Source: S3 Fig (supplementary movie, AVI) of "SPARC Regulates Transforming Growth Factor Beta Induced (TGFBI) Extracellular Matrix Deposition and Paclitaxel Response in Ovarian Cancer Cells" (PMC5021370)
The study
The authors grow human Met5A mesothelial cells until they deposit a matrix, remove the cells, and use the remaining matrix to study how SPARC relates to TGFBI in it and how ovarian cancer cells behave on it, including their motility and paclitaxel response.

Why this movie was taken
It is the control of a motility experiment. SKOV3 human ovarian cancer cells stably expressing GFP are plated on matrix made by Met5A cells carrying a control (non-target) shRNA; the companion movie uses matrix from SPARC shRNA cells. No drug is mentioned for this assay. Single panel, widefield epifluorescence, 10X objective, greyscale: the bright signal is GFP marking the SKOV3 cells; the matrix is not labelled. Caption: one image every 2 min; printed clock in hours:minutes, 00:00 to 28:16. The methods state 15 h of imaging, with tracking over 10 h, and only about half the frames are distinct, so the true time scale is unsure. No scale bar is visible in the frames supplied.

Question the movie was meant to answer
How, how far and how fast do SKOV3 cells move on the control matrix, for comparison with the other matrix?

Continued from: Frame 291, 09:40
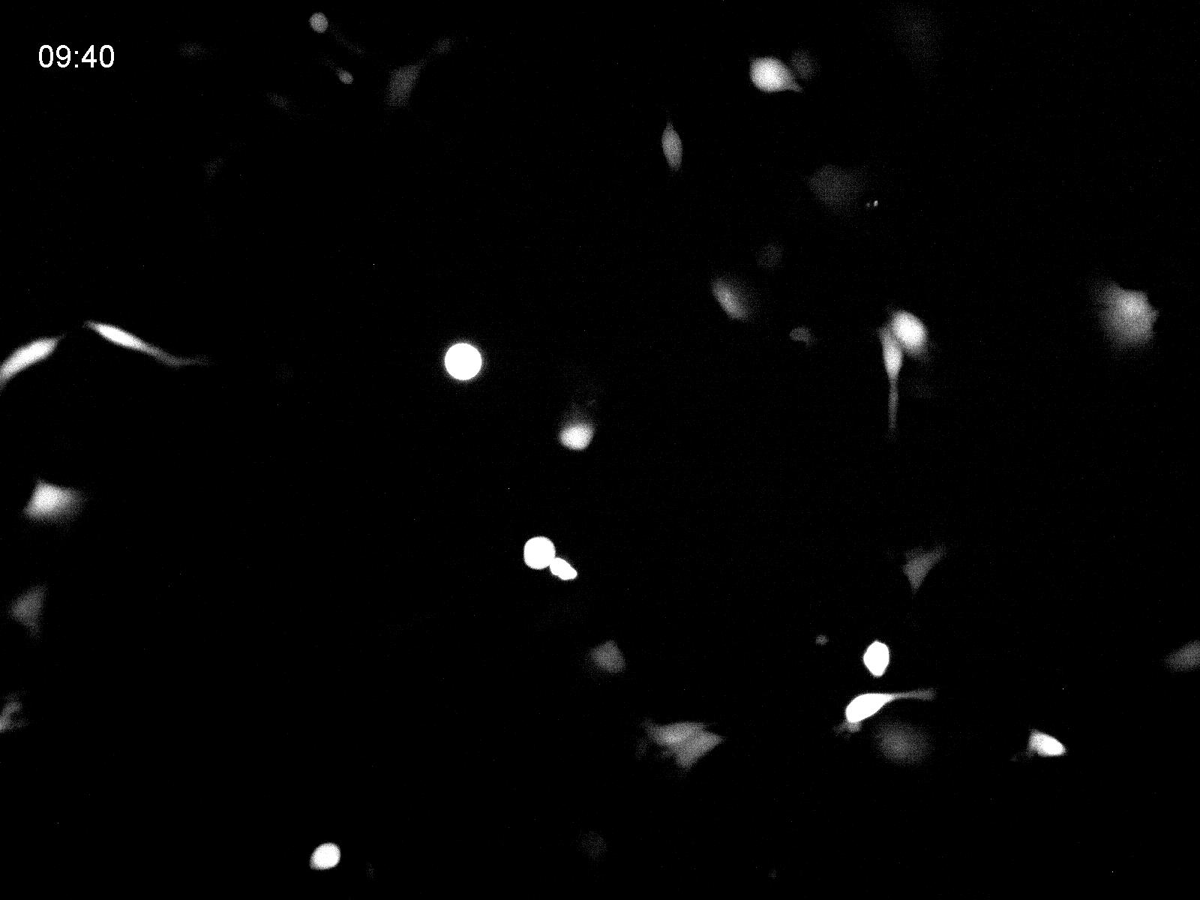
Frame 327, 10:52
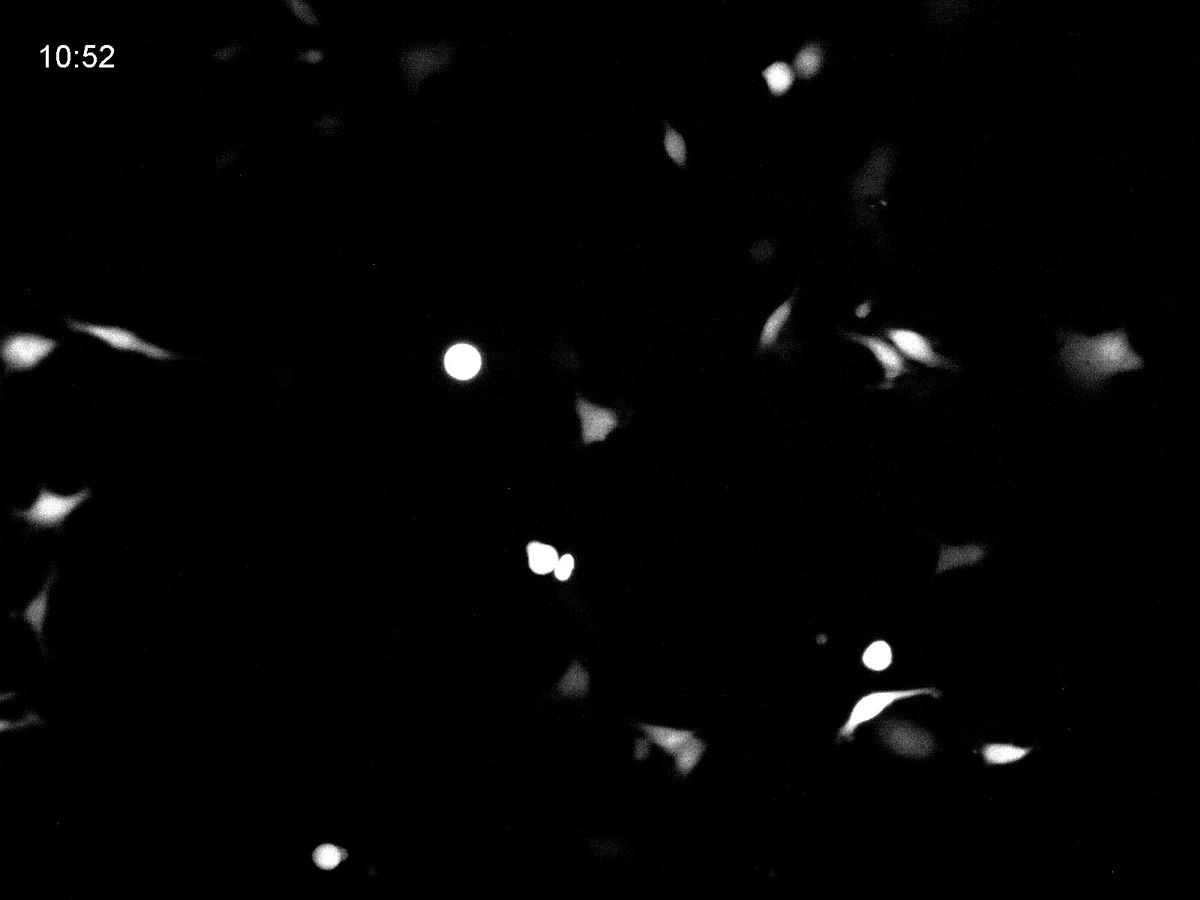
The SKOV3 cells are re-polarising, and the small cell near the lower right shows a full crawling cycle. It rounds by 10:04, spreads a flat, dim lamella on its inner side by 10:28, then pulls its body into it and becomes a spindle about one body length away. This fits actin-driven protrusion, grip on the matrix, then myosin-driven contraction.

Polarity often changes without much travel. The bright cell above the central pair stretches into a thin spindle, then flattens into a triangle near its start. The bright cell near the top points the opposite way, then rounds up in place. At the right, one of two adjacent cells shortens its long tail into a swollen stub and draws it in, while its partner stays alongside.

The left daughters stop separating, so their opposed migration did not persist. The large central cell turns slightly angular without dividing, which further weakens the mitosis reading. The isolated round cell remains fixed.

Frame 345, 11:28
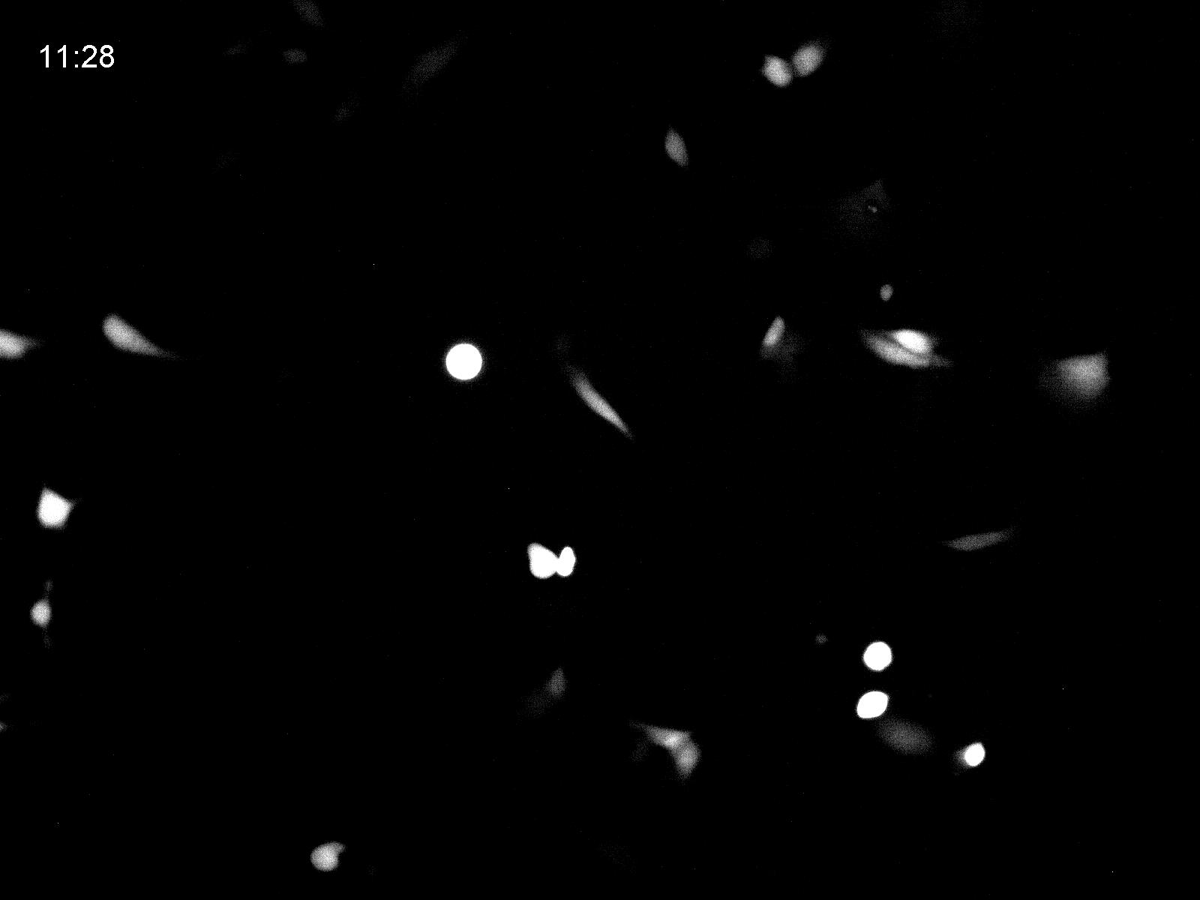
Contraction dominates this interval, with several SKOV3 cells withdrawing processes faster than they crawl. The strongly GFP-positive cell below the round cell at the lower right loses most of its long arm between 11:04 and 11:12, then becomes a compact oval. Such a quick recoil suggests adhesions releasing under myosin tension. A speck remains where the arm tip had been, probably membrane and cytoplasm torn off at a firm attachment. The rounding may precede mitosis, but is not yet proof of it.

The small neighbouring cell rounds again after shifting about one body length inward, repeating its crawling cycle. At the left edge, the inner of two cells pulls back the end facing its partner, widening the gap, while its other tip stays anchored. Other cells lose arms, although dimmer display may hide the finest.

The triangular cell above the central pair returns to a thin spindle, so its polarity remains changeable. At the right, one adjacent cell elongates along its partner. The large central cell remains undivided.

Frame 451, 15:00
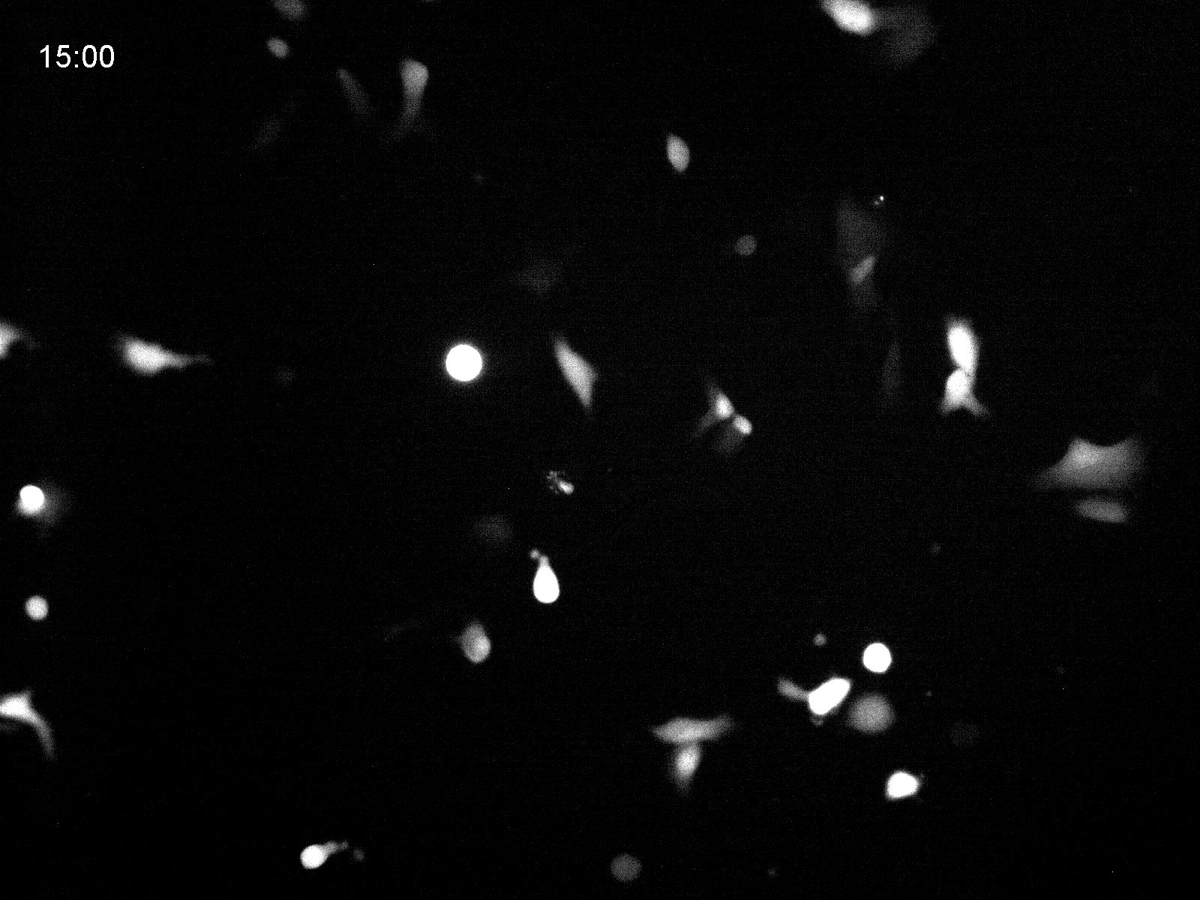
Division and probable death now run alongside migration in the SKOV3 population. The strongly GFP-positive cell that lost its long arm becomes spherical, is lobed by 12:48, resolves into two touching bodies by 13:12 and has re-extended processes by 15:00. Its recoil was therefore mitotic rounding, as suspected. A cell at the left edge also rounds and becomes two-lobed between 13:32 and 13:52, but the lobes draw back into one compact body by 14:04, so its division is unproven; it may have failed to pinch apart, or only blebbed.

The smaller cell of the central pair keeps blebbing, breaks into small bodies by 14:24 and leaves what is probably its debris some distance away at 15:00. Apoptosis now fits better than late division. Its large neighbour, still undivided, becomes teardrop-shaped.

Motility remains uneven. The dim spindle cell at the right travels several body widths and settles beside the triangular cell, which also shifts and spreads. The two adjacent bright cells pivot from side by side to end to end without parting, suggesting persistent contact. The isolated round cell stays fixed. The general brightening from about 13:36 includes the background, so it is not GFP induction.

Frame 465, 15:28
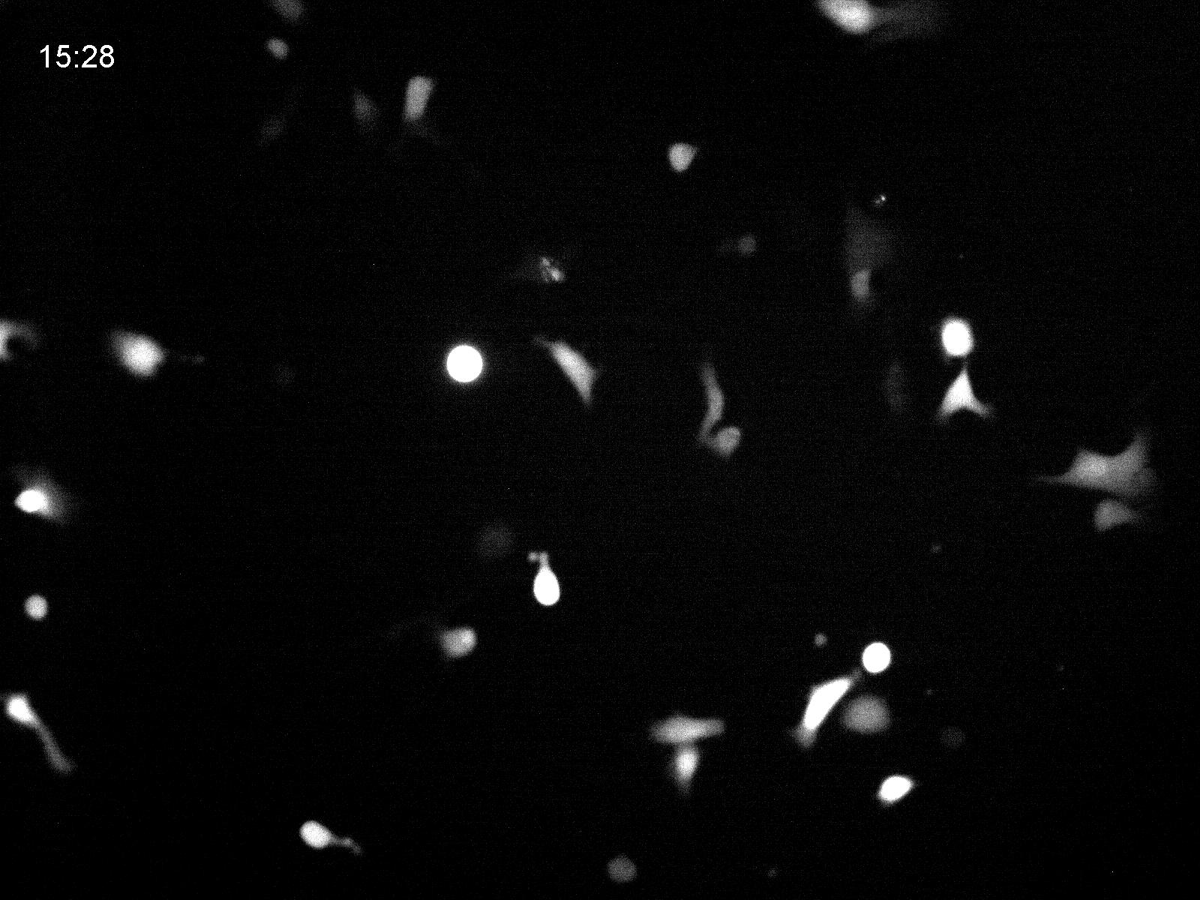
The SKOV3 cells are breaking contacts and switching polarity, with little travel. The two bright cells joined end to end at the right thin their junction to a narrow neck by 15:20. By 15:28 the upper one is round and the lower is a triangle pointing at it, with little or no visible link. Contraction has probably peeled the contact apart, so it was less persistent than the last note suggested. The upper cell could be starting mitotic rounding.

The strongly GFP-positive cell that recently divided withdraws its side process while stretching along a different axis, a switch complete by about 15:20. The left spindle cell draws in its tail and leaves a speck behind, probably torn off at a firm adhesion.

The granular cluster, probably apoptotic debris, wanders several cell lengths between stationary cells and ends over a dim cell. That is faster than the crawling around it, so it is probably drifting; uptake by a cell is unproven. The teardrop cell stays undivided.

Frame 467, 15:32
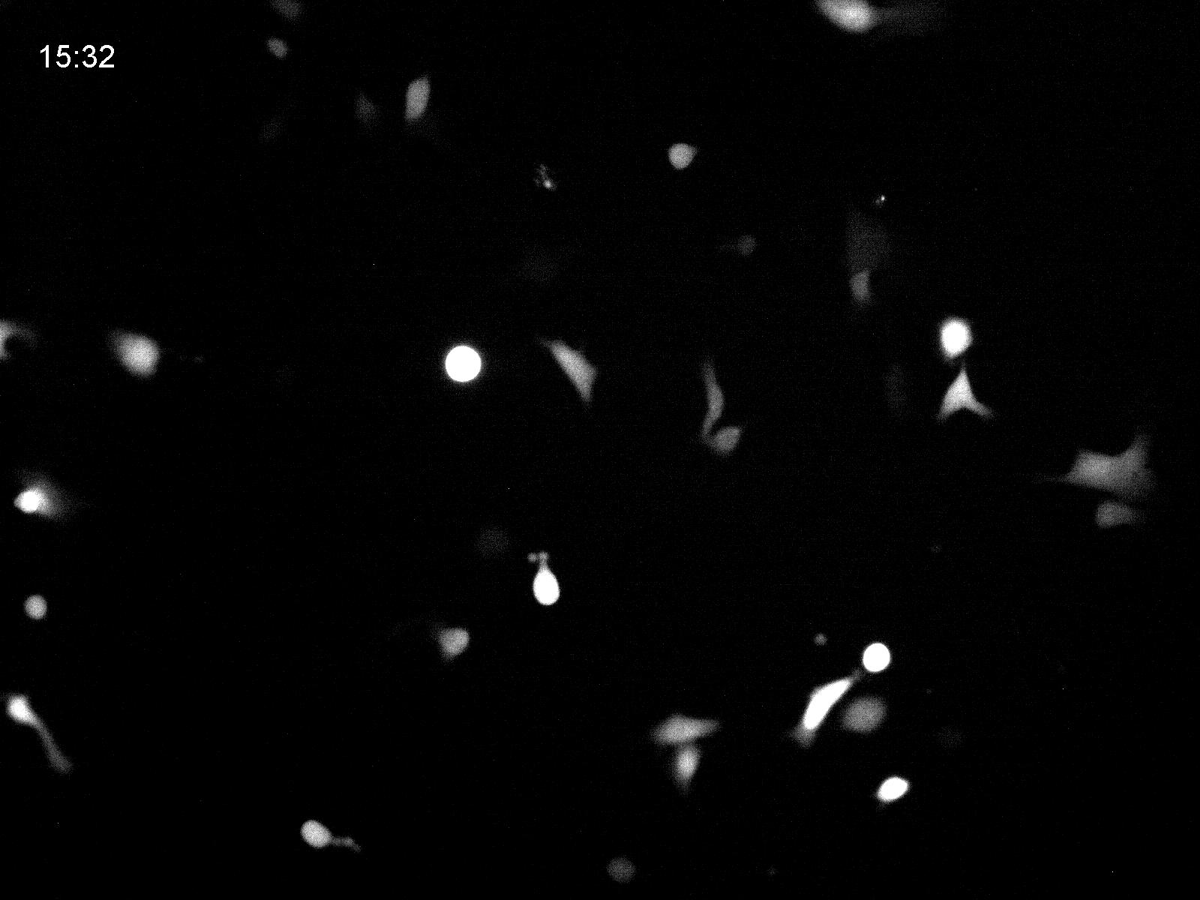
The SKOV3 cells barely change in these four clock minutes, as expected when crawling is slow. The clearest movement is passive: the granular cluster, probably apoptotic debris, leaves the dim cell it lay over and reappears two to three cell diameters away, while that cell stays where it was. Uptake by this cell is therefore unlikely. The debris was probably drifting above it in the medium, so its displacement should not count as motility.

Attached cells make only small adjustments. The flat upper cell of the T-shaped pair tapers at its blunt ends but stays against its partner, probably through slight edge retraction. The two recently separated cells at the right remain apart, the upper still round and undivided, so mitotic entry is unproven. The teardrop cell keeps small bodies at its narrow tip, perhaps blebs or adhering debris. Slight dimming across many cells hides faint processes, so the triangular cell's shorter-looking arm is not secure evidence of retraction.

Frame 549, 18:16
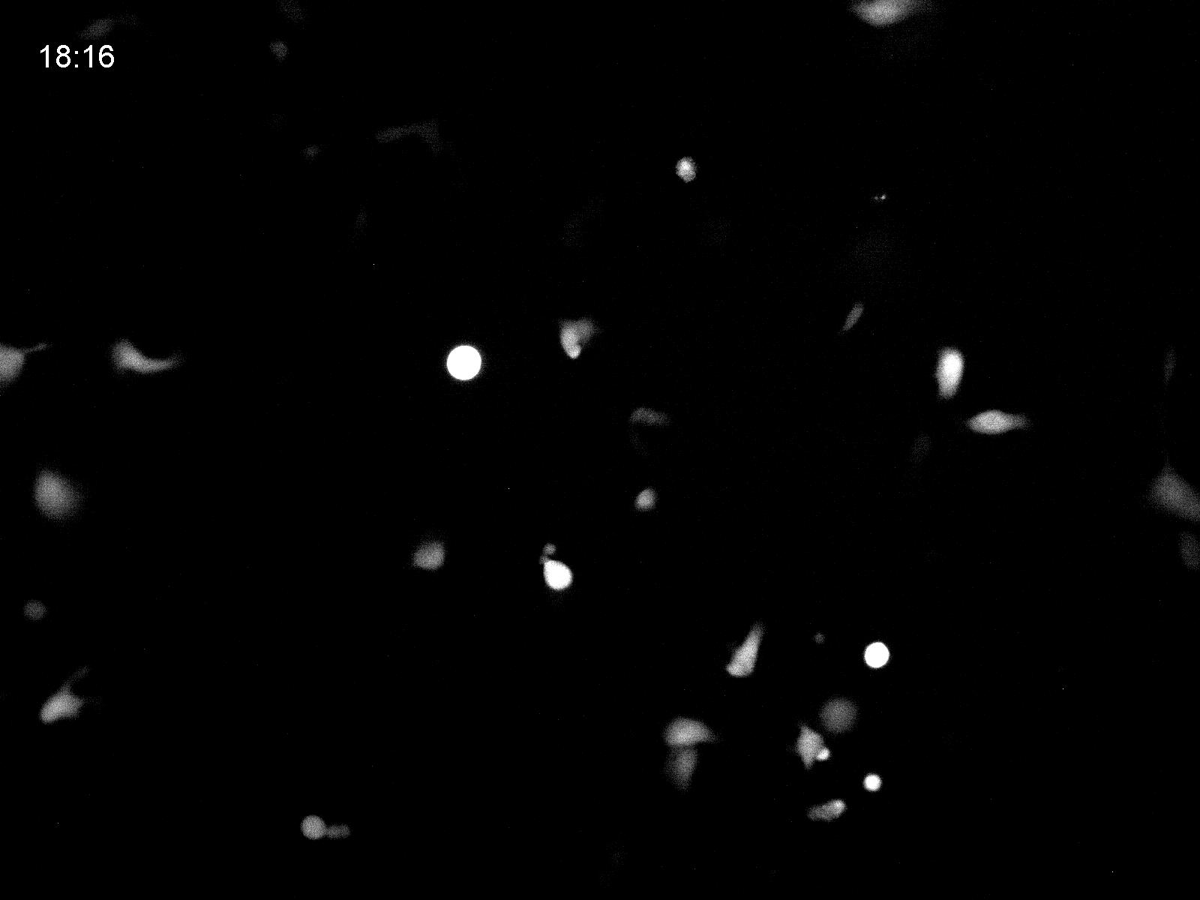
The SKOV3 cells are dispersing again, with sister cells and neighbours letting go of each other. The strongly GFP-positive cell beside the round cell bends into a boomerang at 16:24 and is two cells by 16:56. It did not round first, so the "single" cell that switched axis at 15:28 was probably two daughters still pressed together. One crawls off about two body lengths, repeatedly re-polarising; the other stays and forms a bright bleb-like knob. Below them, the bright oval parts into a small round body and a granular spindle, through unequal re-spreading or perhaps damage.

Near the top centre, the small spindle cell, attached close to the same place since early in the movie, loses its points between 17:44 and 17:48 and stays round and increasingly lumpy. It may be entering mitosis or losing its hold.

At the right, the two separated cells touch again, then part by 16:56. The upper one elongates undivided, weakening the mitosis reading. The dim central pair also separates, whereas the T-shaped pair stays joined, so contact stability varies.

The cell left of the teardrop cell makes the steadier run, about two and a half body lengths. The teardrop barely moves and the isolated round cell stays fixed. Near the top left, the bright spindle dims as it flattens into a thin, armed shape.

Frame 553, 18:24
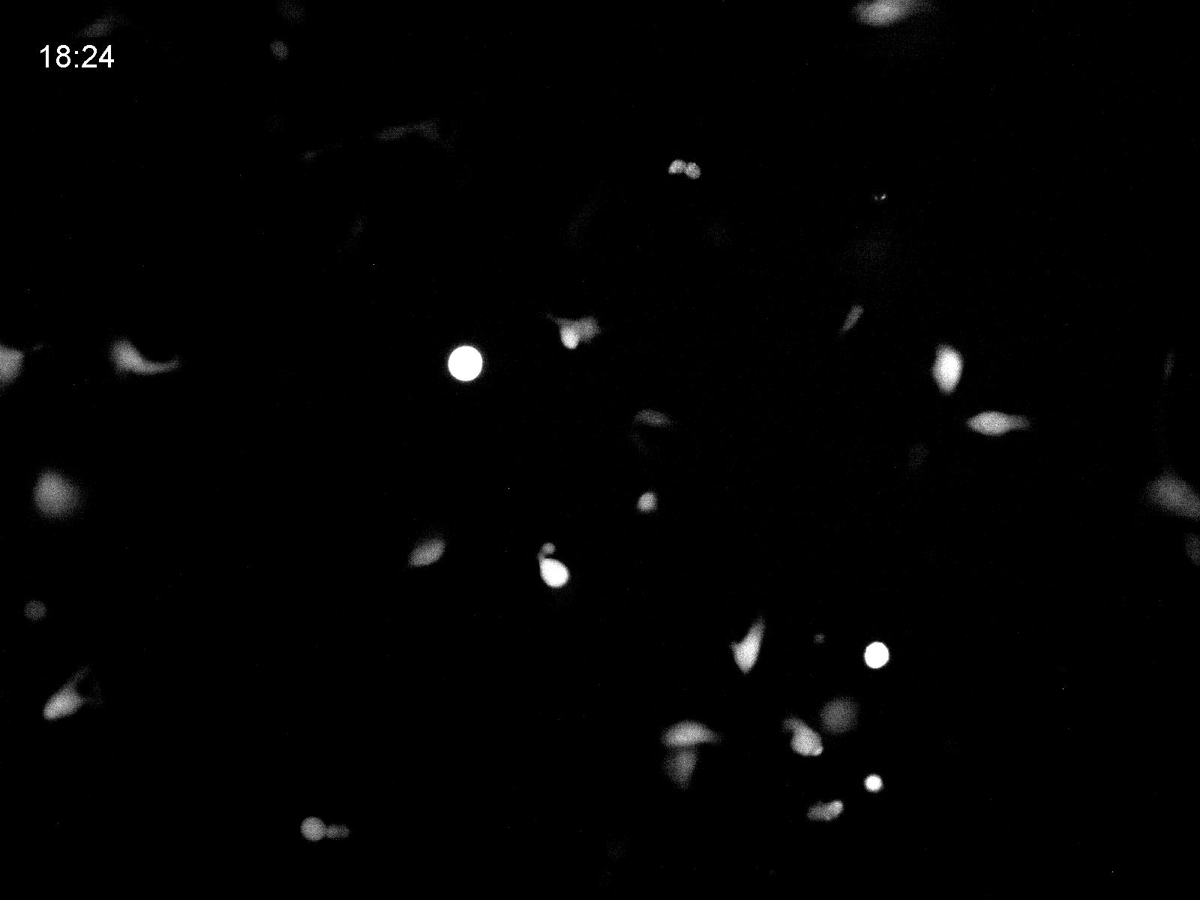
The SKOV3 cells mostly reshape in place over these eight clock minutes, as expected when protrusion and retraction outpace body travel. The two daughters that separated earlier show this best. The one with the bright knob rounds up its spiky outline and puts out a hooked end on the opposite side, while the knob shrinks into its margin. This fits a bleb retracting as actin and myosin rebuild the cortex, and argues against a permanently shed fragment. Its sister narrows its blunt end to a point and grows a side spur, so its polarity remains unsettled.

The cell beside the large, isolated round cell extends a thin pointed arm, whereas the left-edge cell largely loses its arm, leaving a faint trace.

Near the top centre, the former spindle cell that had rounded up becomes two-lobed and comes loose: at 18:20 it sits about a cell diameter away, and at 18:24 it is back near its old site, turned by about a quarter. An attached cell would not jump and tumble like that, so its grip on the matrix has probably gone. The two lobes could be division or early apoptotic fragmentation; its displacement is passive and should not count as motility.

